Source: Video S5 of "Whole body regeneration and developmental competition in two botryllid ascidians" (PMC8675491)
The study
Botryllids are colonial marine chordates whose bodies (zooids) share one network of blood vessels embedded in a clear tunic. Vessels end in oval, closed ampullae. Three generations coexist: zooids, primary buds and the youngest, secondary buds. The authors surgically remove bodies from Botryllus schlosseri colonies, collected in Santa Barbara and grown on glass slides, and follow the tissue that remains.

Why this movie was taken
It follows a colony directly after surgery in which secondary bud tissue remained with the vessels and tunic. Live stereomicroscope view, apparently darkfield, single panel; no genotype, dye or fluorescent marker is stated, so colours are not reporters. An open white arrow is drawn in the first frame; the caption does not say what it marks, probably a secondary bud. Timelapses in this study were taken every 5 min at 19 °C in filtered seawater; the interval between frames of this file is not confirmed. No clock or scale bar is seen in the two frames supplied.

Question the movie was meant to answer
In the first hours after surgery, what happens to the remaining bud tissue, in position and form, relative to the surrounding vessels?

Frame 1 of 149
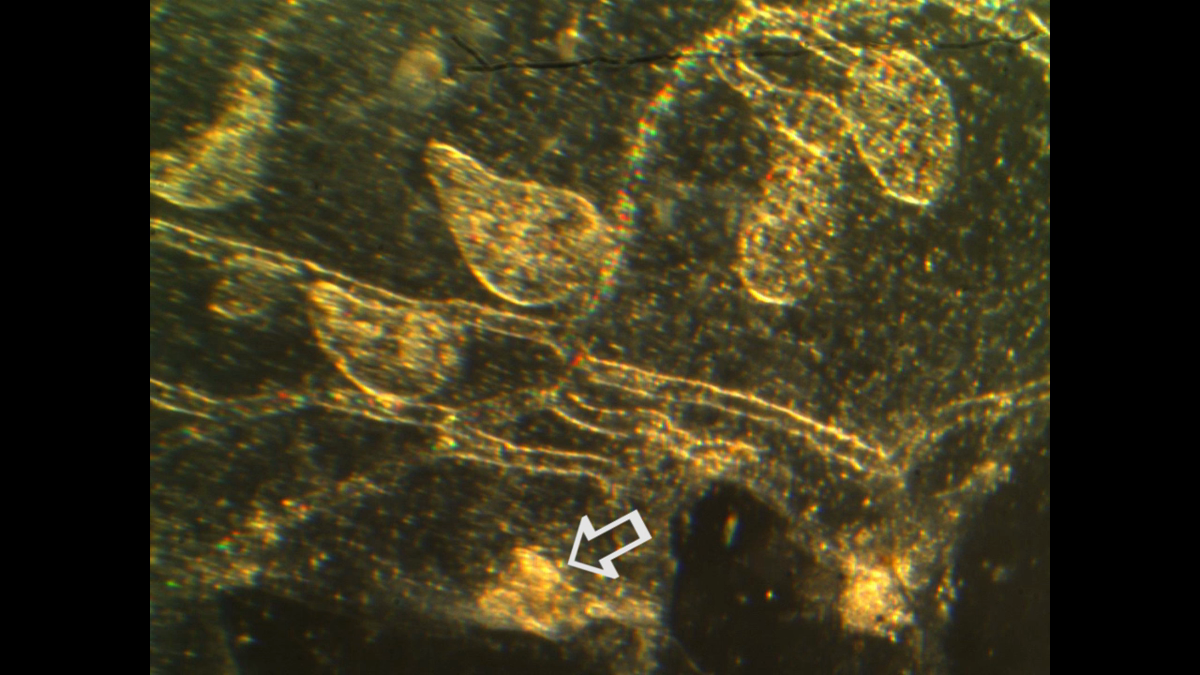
A botryllid colony is one body shared among many: zooids and their buds normally draw on a single network of epithelial vessels running through the clear cellulose tunic. Blood cells circulate in these tubes, in intact colonies driven by the zooids' hearts and by contractions of the ampullae, the blind vessel endings. Surgery has taken away the bodies, so the hearts that helped drive flow are gone. The experiment asks whether leftover secondary bud tissue, a very early generation normally supplied through its parent bud and the vessels, stays put, moves, regresses or grows.

At this first time point the vascular bed is still largely intact. Vessels keep paired, continuous walls with open lumens, and several ampullae are distended and packed with light-scattering cells. In the vessel curving past the central ampullae, cells show separated colour fringes, probably because they moved between colour exposures, which would mean blood is still flowing. Dark gaps in the tunic beside the vessels are probably where bodies were cut out. At their margins lie two dense, irregular tissue masses; the arrowed one is probably the secondary bud remnant, while the other could be bud tissue or wound debris and clustered blood cells. Neither shows a resolvable bud epithelium, and their vascular connections are unclear.

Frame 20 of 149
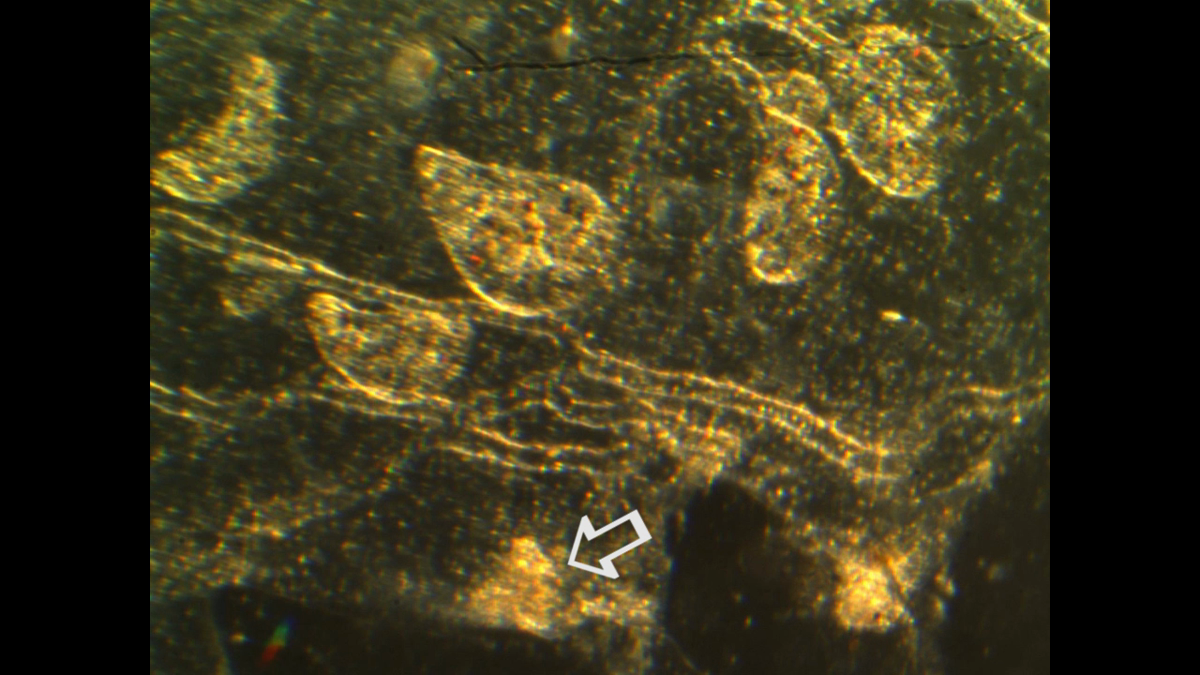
Blood still moves through the vascular bed without the zooids' hearts, but delivery to individual branches is now intermittent. The thin vessel curving past the central ampulla first carries a stream of colour-fringed cells, which supports the earlier reading of flow. Early on the stream continues across the main vessel's near end into a branch beneath the lower ampulla, so these tubes probably meet there, although overlap in depth is possible. The thin vessel then thins out, refills with cells showing little fringing, so probably slower or stalled, and by now is almost empty. Because it refilled in between, this is more likely changing pressure or vessel calibre than permanent closure. Ampullar contractions are the probable pump: the paired ampullae near this vessel's far end change outline and their shared neck bulges, although frames this sparse cannot show a rhythm.

Inside the central ampulla, evenly spread cells give way to clumps and cell-poor gaps, probably because sluggish flow lets blood cells settle or aggregate.

The arrowed remnant keeps its base at the wound margin, but its vessel-facing end already reaches slightly toward the vessels, lengthening the mass by about one eighth. Tissue rearrangement or migration of part of it is possible; growth is not shown. The second mass holds its place and the main vessels persist.

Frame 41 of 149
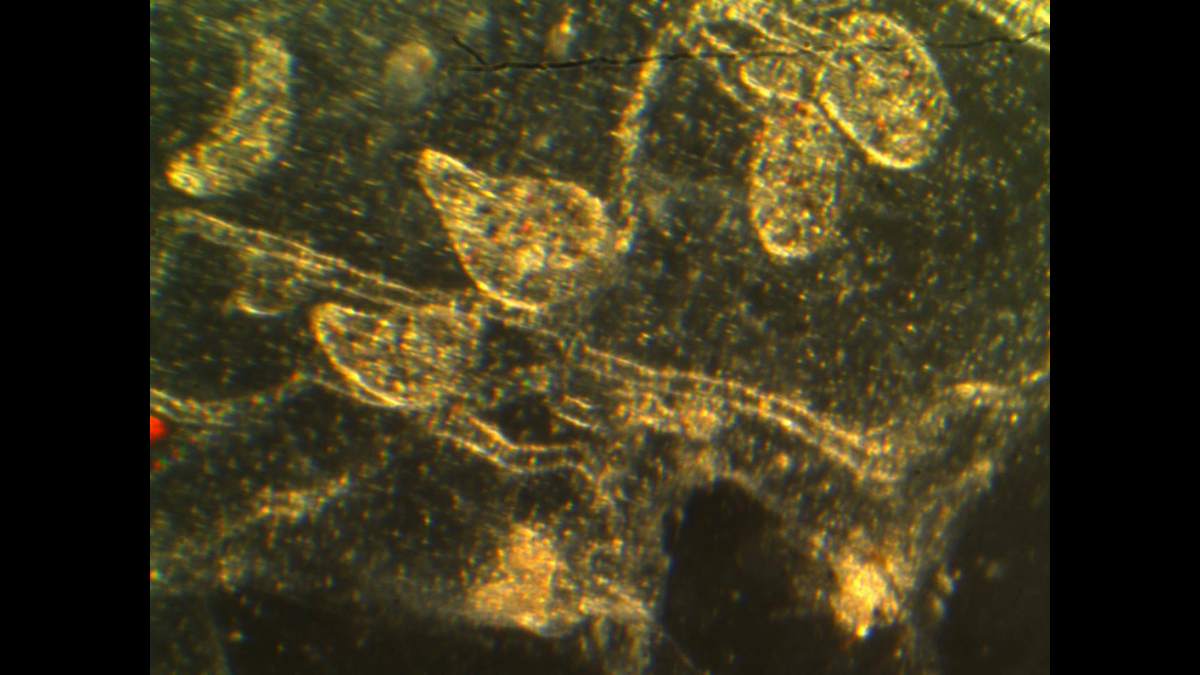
The remaining vessels are now changing shape while blood keeps shifting through them, and the bud remnant keeps reaching toward them. The thin vessel beside the central ampulla refills, empties almost completely and is packed with cells again by the end, confirming that its earlier emptying was reversible. The clumps in the central ampulla also disperse, so its blood cells had not aggregated permanently.

Several ampullae draw back: the blunt ends of the paired ampullae shift toward their necks, and the crescent-shaped ampulla pulls its outer end inward. These ends move in different directions, so drift of the whole preparation cannot explain them. Contraction of the vascular epithelium is probable, perhaps with altered filling. Near the wound, roughly parallel branches become a shorter, bent loop whose bend lies opposite the remnant, and a neighbouring branch end between the main vessel and the dark gap becomes packed with cells. Local retraction or remodelling is likely, though whether any branches fused is unclear.

The previously arrowed remnant is about a quarter longer than at the start: its base stays at the wound margin while its free end advances. This is a directed change of form, but whether tissue migrates, stretches or grows cannot be told. The second mass holds its position.

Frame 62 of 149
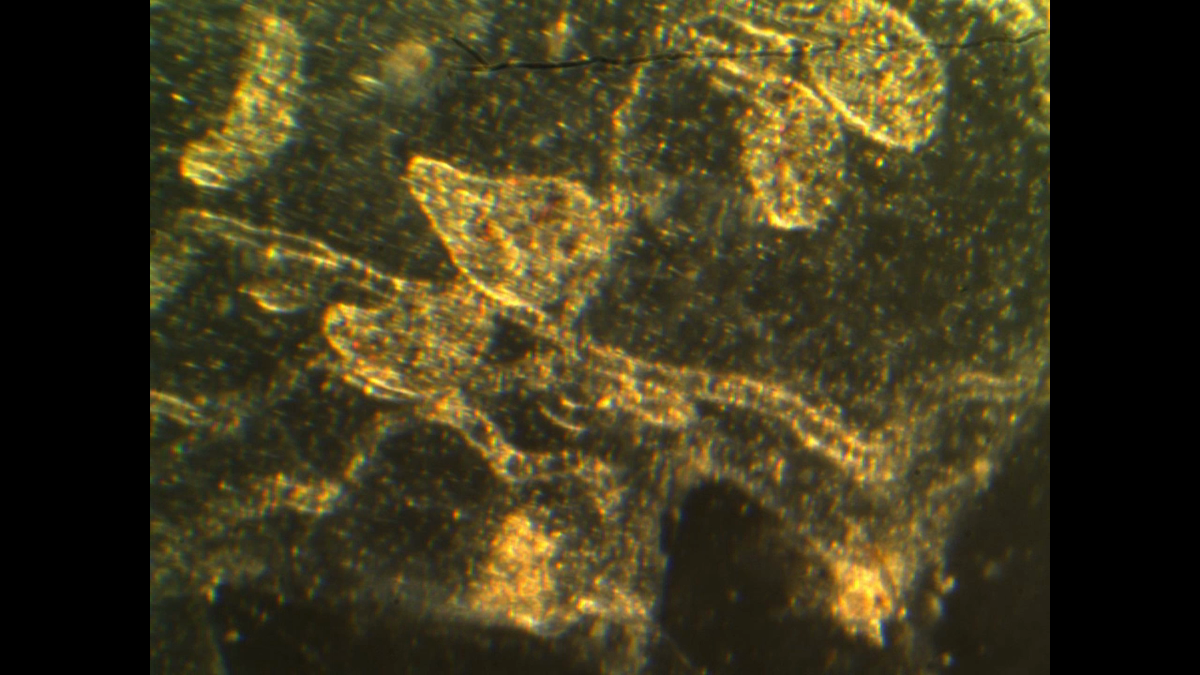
The vascular bed keeps contracting and rearranging, while the bud remnant slowly closes on the bent loop. Both paired ampullae pull their blind ends further toward their necks, the smaller one fastest late in the interval, and the ampulla below the central one also shortens. This retraction now runs in one direction across many frames, so it is more than an ampullar pulse; sustained contraction of the vascular epithelium is probable.

The main vessel bows near the wound, the cell-packed branch end beside it is drawn up against it, and the bent loop, formerly a clear lumen between two walls, fills with cells. Contracting ampullae may be displacing blood into these branches. A side branch on the loop's far side becomes traceable to the ampulla's base, by refilling or reorientation; new fusion is not shown. The thin vessel still carries intermittent flow, moving, thinning and refilling.

The remnant is now about a third longer than at the start and slightly narrower, with its base still at the wound margin. The loop's bend meanwhile sags toward it, so the space between them is a little over a third of its starting width. Both sides contribute, with the tissue moving further. No vessel can yet be followed into the remnant, so a pull from the vessels is not evident. The second mass stays put.

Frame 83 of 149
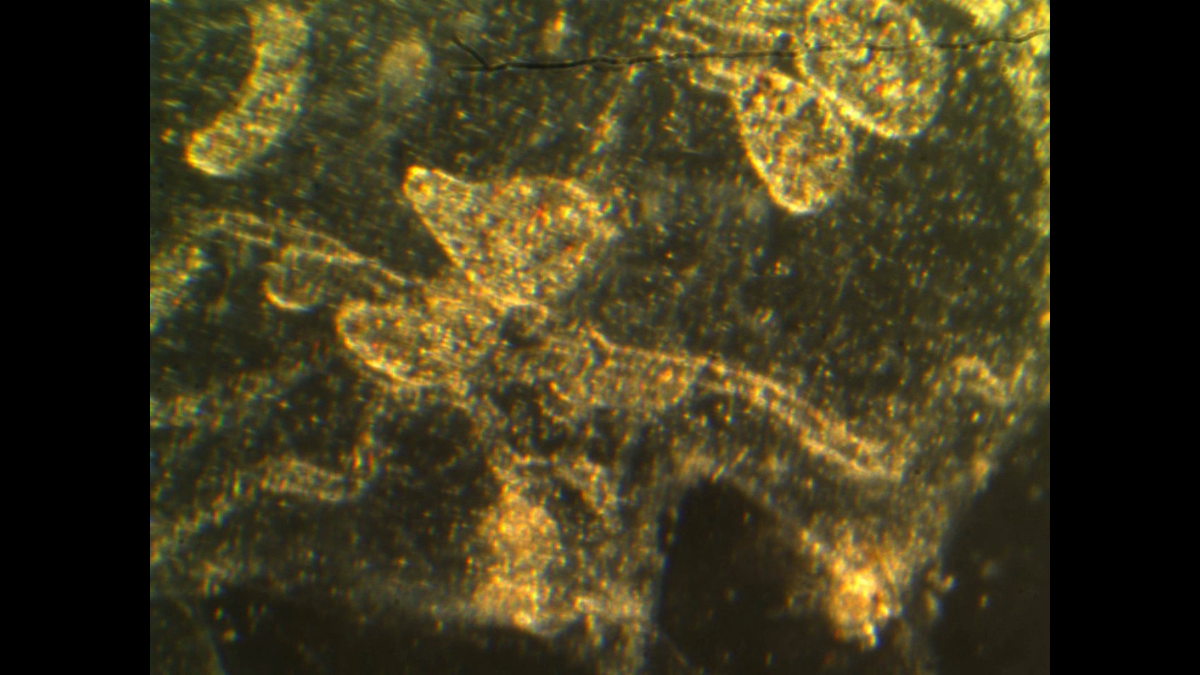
The bud remnant has reached the vascular bed: its free end advances until it meets the bend of the loop by the end of the interval. The mass, about half as long again as at the start, still has its base at the wound margin. Most of the approach comes from the tissue, which suggests migration or active extension, although a fine connection already pulling on it could go unseen; growth is not shown. Contact in this view does not prove that the tissue and the vessel are joined.

The vascular network continues to contract around its central junction. The cell-packed branch end drawn up earlier now merges in view with the main vessel's near end to form a broad pouch, while farther along the main vessel stays a narrower, cell-poor tube. Whether branch and vessel share a lumen is unclear. A gap opens in the wall between the central ampulla's base and the main vessel, leaving a short spur. A similar gap appeared there earlier when the thin vessel emptied, and colour-fringed cells stream down the thin vessel toward it now, so it is probably that vessel's mouth rather than a tear.

Both paired ampullae withdraw further and the smaller one's neck tapers; the crescent-shaped ampulla and the one below the central ampulla also shorten, consistent with sustained epithelial contraction.

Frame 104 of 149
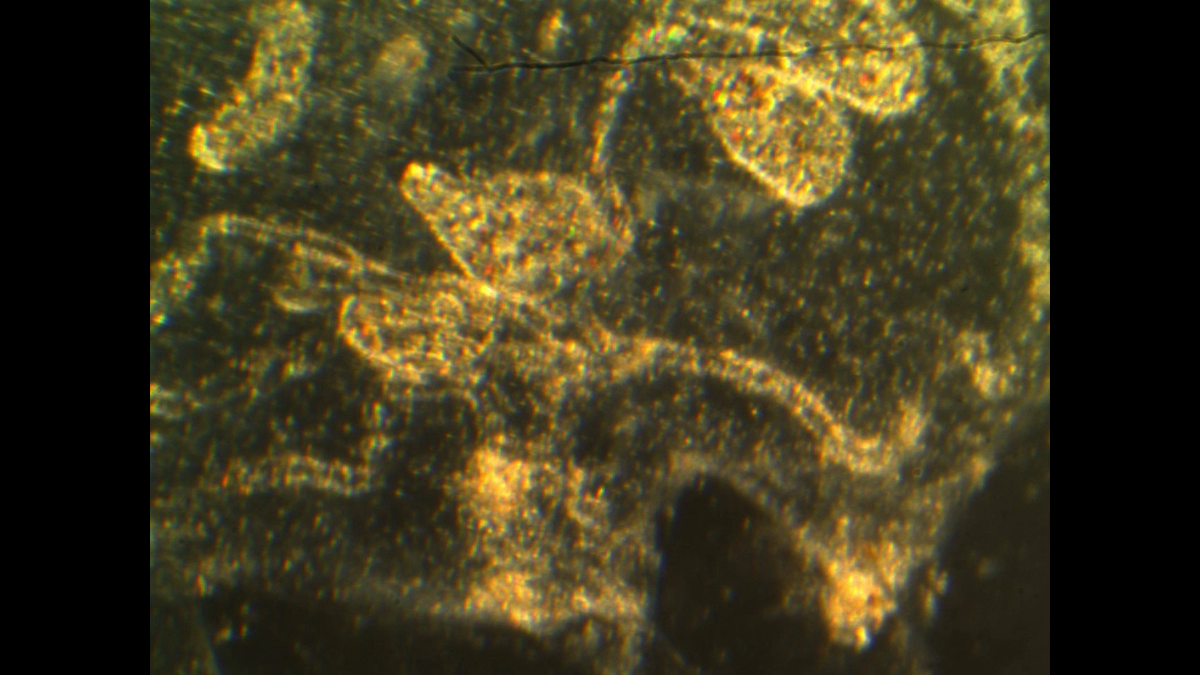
The bud remnant is now splitting, with its vessel-side part apparently attached to a vessel. Once it lies against the loop's bend, a limb with two clear walls can be followed from the base of the lower ampulla straight to the leading end of the tissue. The mass then thins in the middle and resolves into two dense parts: one stays at the wound margin while the other becomes compact and moves on toward the junction. From this point traction by the retracting limb is plausible, but the earlier advance began before any such link was visible, so active migration remains possible. Bud identity and growth are unproven, and a continuous lumen is not shown.

Blood is being redistributed through a junction that is still open. The central ampulla's wall can again be traced into the main vessel, which fits a vessel mouth closing. The pouch flattens as its cells thin out, and the cell-poor tube beyond then fills with colour-fringed, probably moving cells and ends up packed. Contraction of the pouch could have driven its blood onward, though inflow from the ampullae may contribute. The thin vessel keeps pulsing with cells, which reach the spur.

The larger paired ampulla withdraws further, while the smaller one's neck broadens, so its taper was not permanent. The other mass stays at its margin.

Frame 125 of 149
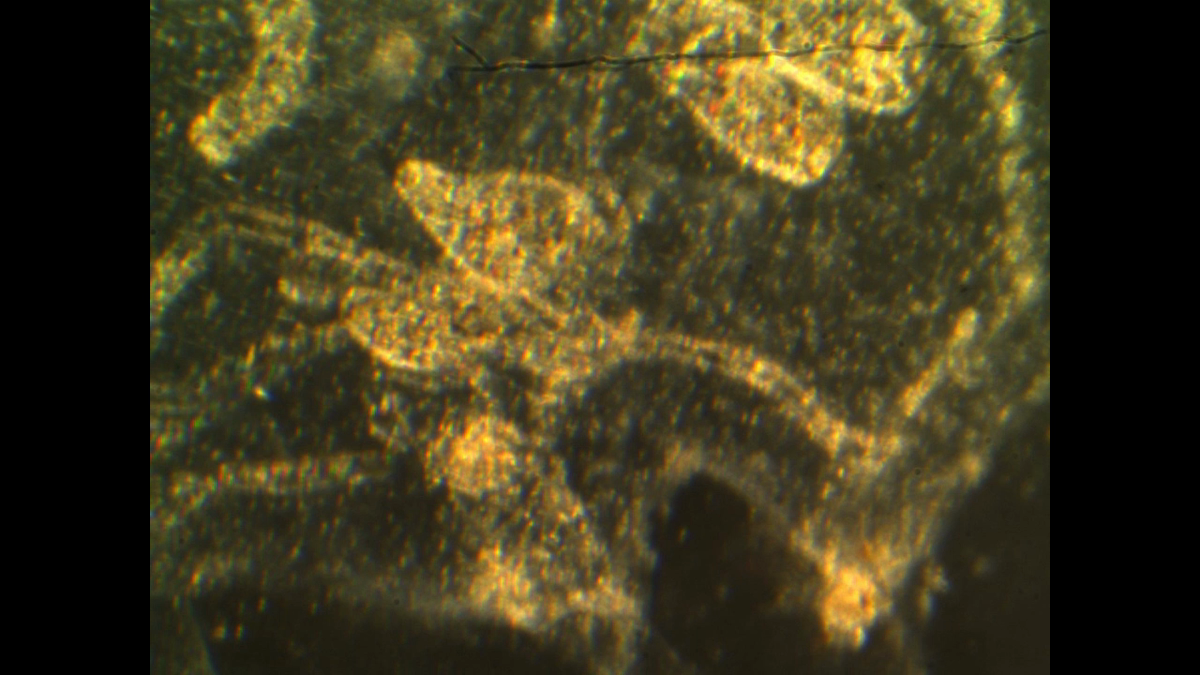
The compact part of the bud remnant moves on toward the central junction as a coherent body. It pulls clear of the part left at the wound margin and rounds up. It keeps its form while neighbouring vessels fill and empty, so a loose gathering of blood cells is now less likely than attached tissue, probably a bud remnant. The vessel limb that reached it earlier narrows midway to a short, dense cord between the body and the vessels, then becomes hard to trace. It may be shortening and reeling the tissue in, or collapsing as it empties. The picture also softens steadily, so fine links and any thin bud epithelium could be lost from view. The body does not clearly enlarge.

Circulation still alternates. The thin vessel streams, empties, streams again to the spur and empties. At the main vessel's far end, a short side branch fades, then returns as a long, cell-filled tube reaching a former patch of cells, probably by reopening rather than new growth. The upright limb on the loop's far side fades, through collapse or retraction, while the smaller paired ampulla shortens further. The other mass stays at its wound margin without a clear change in form.

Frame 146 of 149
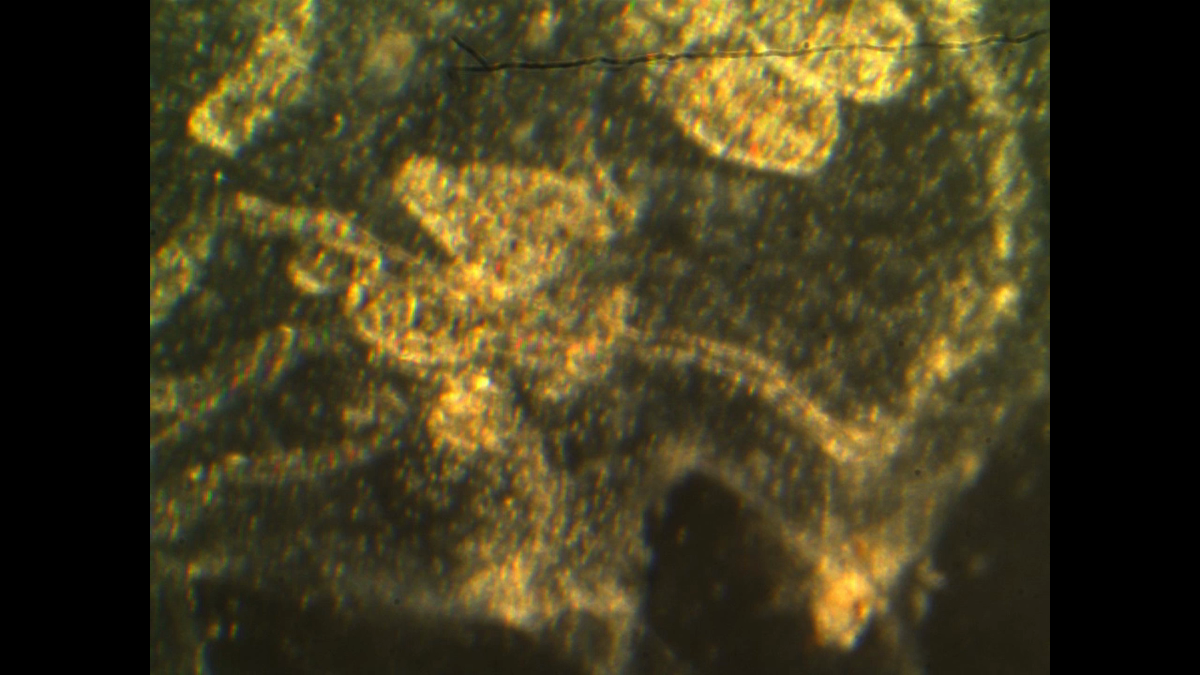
The compact body has now reached the central junction. Its leading side tapers toward the cell-filled pouch midway, and by the end the gap has closed, while the part left at the wound margin stays there. The pouch and the ampulla bases crowd together over the same period, so traction from contracting vessels through the limb seen earlier is probable, with continued migration as the alternative. Contact in this increasingly soft view does not prove a shared lumen, and the body does not clearly enlarge or show a bud epithelium.

Blood still shifts between branches: the thin vessel streams, empties, refills and empties again. A swimmer crossing the field leaves separate colour images, which supports reading fringed cells as moving. The main vessel narrows, then reopens as a cell-poor tube. On the junction's other side, a vessel's bend disappears abruptly late on, leaving a cell-filled stump; collapse or separation could explain this. Both paired ampullae shorten further. The other mass stays at its margin, so the two masses behave differently.

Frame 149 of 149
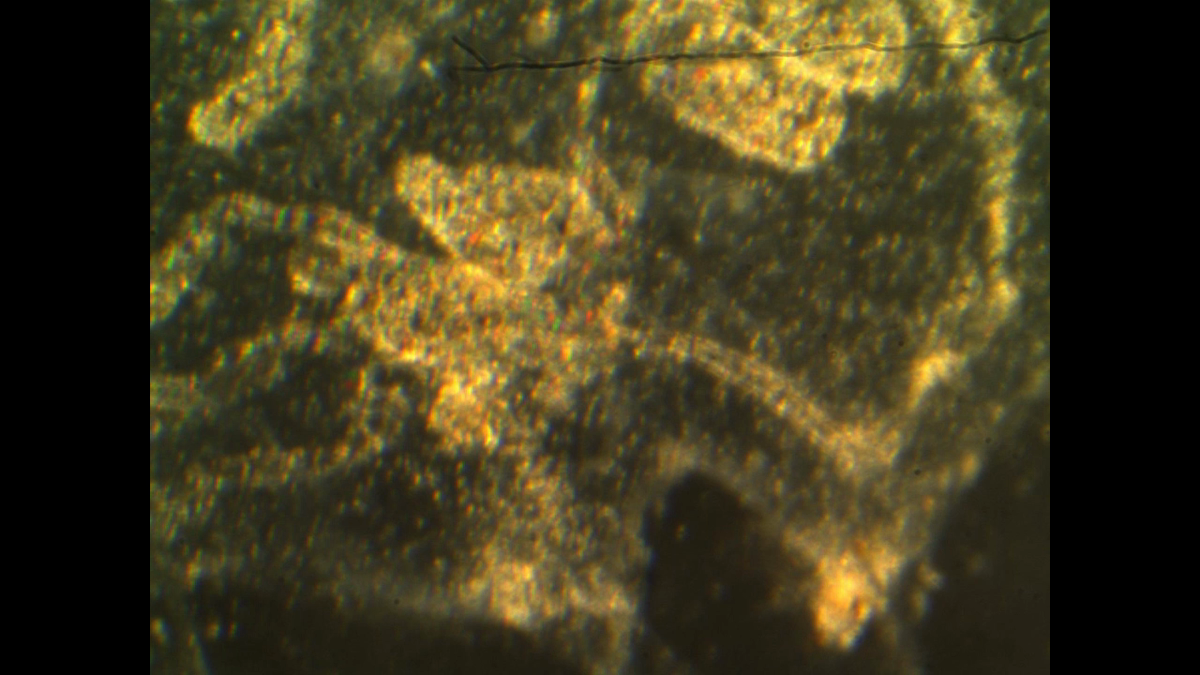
The vascular bed is still redistributing blood, and vessels that looked broken prove able to reopen within a single time step. On the junction's far side, the vessel's missing bend returns as a continuous, cell-filled tube running into the junction. Its loss at frame 146 was therefore probably collapse or emptying, not separation. An upright limb below it also becomes traceable again, probably the limb that faded earlier, while the neighbouring branch's packed end thins out. The thin vessel beside the central ampulla partly refills. Filling in some branches as others drain fits shifting pressure, probably from ampullar and vessel contraction.

The compact body remains against the junction, neither clearly larger nor rounder, and the other mass stays at its margin. The movie thus ends with one probable bud remnant that has elongated, met a vessel, split and moved into the contracting vascular bed, while the other mass has only shifted slightly with the wound edge. Neither shows clear growth or a resolvable bud epithelium, so absorption, regression and later development all remain possible.

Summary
In an intact botryllid colony, zooids, buds and ampullae share blood through one vascular network. After body removal, blood in this fragment still moves without zooid hearts, probably driven by ampullar and vessel contractions. The file holds 50 distinct pictures, almost all shown for three frames each; if pictures are 5 min apart (unconfirmed), it spans about 4.1 h. By frame 20 (~0.5 h), flow in the thin vessel beside the central ampulla is intermittent, and the arrowed mass, probably a bud remnant, has begun to extend toward the vessels. By frame 41 (~1.1 h), several ampullae retract and the mass is a quarter longer; by 62 (~1.7 h), a third. It meets the bend of a vessel loop by frame 83 (~2.3 h). A vessel limb can then be followed to its tip, and it splits into a stationary part and a compact part (by 104, ~2.8 h). The compact part rounds up and moves inward (125, ~3.4 h), reaching the junction by 146 (~4.0 h). Vessels repeatedly empty and refill, and apparent breaks prove reversible. The study's movie of vessels stripped of all buds also shows ampullae drawing in and crowding over its first 5–10 h, so this retraction does not require a bud.

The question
The movie answers partly. Position is fairly clear: the tissue's base stays at the wound margin while its free end advances from the first half hour, reaching the loop by frame 83; a compact part then separates and lies against the junction at 146–149. The vessels also change: the loop's bend sags toward the tissue, then the limb shortens and the ampulla bases crowd together. The early approach has no visible vascular link, so migration or active extension is likely; after contact, traction by contracting vessels is also likely. In other B. schlosseri surgeries, leftover tissue migrates through the tunic to the vessels and reshapes into vesicles (PMC8882763). Form is less clear: the mass elongates, splits, rounds, then tapers toward the pouch, without clear enlargement or a resolvable bud epithelium, although the picture softens severalfold and could hide one. The second mass only shifts slightly with its wound edge. Bud identity, a shared lumen and eventual fate remain unresolved.

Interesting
1. Ampulla tips withdraw several times as far as the wound edge and dark gap shift (frames 1–149). The vasculature may contract through the tunic rather than being carried by its shrinkage. Retraction: fairly sure; mechanism: unsure. Test by tracking tunic cells against labelled vessel walls, with and without a myosin inhibitor.

2. Vessels empty, vanish from view and return along the same course (thin vessel, frames 1–149; far-side bend, 146–149). Reversible collapse could route limited blood between branches. Emptying and refilling: fairly sure; a routing role: speculative. Test with fast imaging of injected fluorescent beads while measuring ampullar and vessel calibre.

3. The remnant lengthens toward the vessels before a link is visible (frames 1–80), and a vessel limb reaches it only afterwards (clear at 95–101). Attraction between tissue and vessel may come first and traction second. The order as seen: fairly sure; the absence of an early hidden tether: unsure. Test by laser-cutting the loop before or after contact, injecting vascular dye to detect a shared lumen, and staining for bud epithelium and cell death.

